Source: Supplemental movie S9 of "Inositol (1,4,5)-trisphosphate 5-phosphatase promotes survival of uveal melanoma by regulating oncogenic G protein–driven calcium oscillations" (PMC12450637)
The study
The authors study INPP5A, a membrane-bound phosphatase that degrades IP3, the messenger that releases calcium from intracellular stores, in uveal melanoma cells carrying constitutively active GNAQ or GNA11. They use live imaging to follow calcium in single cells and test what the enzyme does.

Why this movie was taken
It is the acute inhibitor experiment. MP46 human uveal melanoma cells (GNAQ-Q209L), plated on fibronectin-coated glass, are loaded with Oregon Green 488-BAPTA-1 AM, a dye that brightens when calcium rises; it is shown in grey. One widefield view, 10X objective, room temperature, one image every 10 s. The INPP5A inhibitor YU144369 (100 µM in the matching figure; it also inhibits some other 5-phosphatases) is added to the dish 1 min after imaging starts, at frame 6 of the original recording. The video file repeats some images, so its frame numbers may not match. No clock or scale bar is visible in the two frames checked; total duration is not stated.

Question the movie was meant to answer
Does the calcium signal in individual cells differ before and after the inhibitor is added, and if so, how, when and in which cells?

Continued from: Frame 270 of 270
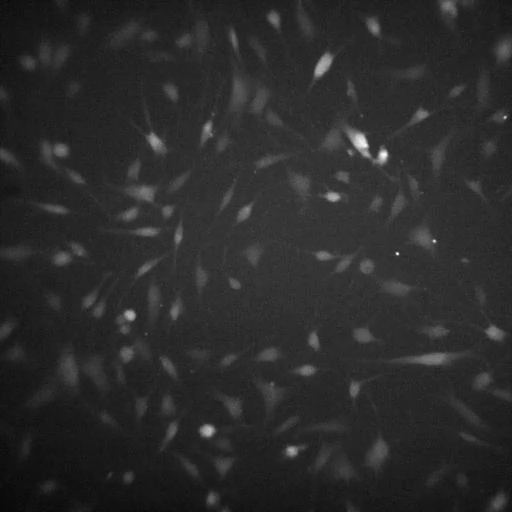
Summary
These melanoma cells carry a Gαq that should make IP3 continuously. IP3 releases calcium from the endoplasmic reticulum, pumps clear it, and INPP5A degrades the IP3. Every third frame is a repeat, so the 270 frames hold about 180 images, or 30 min, and 15 frames are 100 s. Calcium was nearly flat through frame 18. From frames 20–21, roughly 80 s after the addition, cells on the long spindle's side rose, and recruitment swept to the opposite side. By frame 33 nearly four in five cells were high together, and more than nine in ten responded by frame 45. Early responders recovered, and a second, weaker surge peaked near frame 72 with about two in five cells high. From about frame 93 one fifth or fewer were usually high at once, easing to about one in ten, but most cells fired again. The long cell kept cycling every 15–17 frames (100–110 s) from frame 21 to about 216, with shrinking rises. Repeated firing shows that stores refilled; receptor inactivation and recovery probably helped set the pauses. Resting dye signal fell by almost half, so late spikes look weaker than equal early ones.

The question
Yes, the signal differs: nearly silent cells become asynchronous spikers. Frames 1–18 show the baseline, 20–38 the recruitment, 66–75 the second surge, and 93–270 the sparser spiking. Responders include spindle, multipolar and rounded cells across the field; only a few never clearly rose. The movie answers the before-and-after question clearly, but the cause only partly. Loose cells drift in the direction of recruitment just before it, which fits drug spreading with the fluid but does not separate drug from flow. There is no solvent control, and the drug has other targets. In the companion recording of untreated MP46 cells, no early mass response occurs, which supports the addition as the trigger. A minority of those cells spike spontaneously later, some in regular cycles, so the sparse late spiking alone is weak evidence for the inhibitor. In other work, INPP5A loss raises IP3 and cytosolic calcium in GNAQ/11-mutant cells (PMC10965444).

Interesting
1. Cells keep different rhythms. The long cell cycles at about 100–110 s, the round lower cell later at 190–220 s, and the left bipolar cell rises near 129, 182 and 240. Store refilling or receptor recovery may differ between cells. Confidence in the different periods is high, in the cause low. Partial SERCA inhibition or calcium-free medium during treatment would test it.

2. Recruitment crosses the field, taking about 40 s between the median cell on the two sides, yet neighbours often fire separately. The left bipolar cell rises at 129 and 182 beside an almost level partner, though the partner led weakly at 62 and joined weakly at 240. Drug arrival probably orders the first wave, with weak coupling afterwards. Confidence is moderate. Adding the drug or solvent from the other side, uncaging IP3 in one cell, and dye transfer would distinguish these.

3. Some cells become more compact. The star-shaped cell below and right of centre has four long processes at frame 38 but short ones by 152 and stubs by 270, and a bipolar cell right of centre becomes an oval with curled remnants by 212. Calcium-driven contraction, altered phosphoinositides, light or stress could cause this. Confidence is moderate, since dimming hides thin processes. A membrane marker with solvent, BAPTA-buffered and INPP5A-knockdown cells would test it.

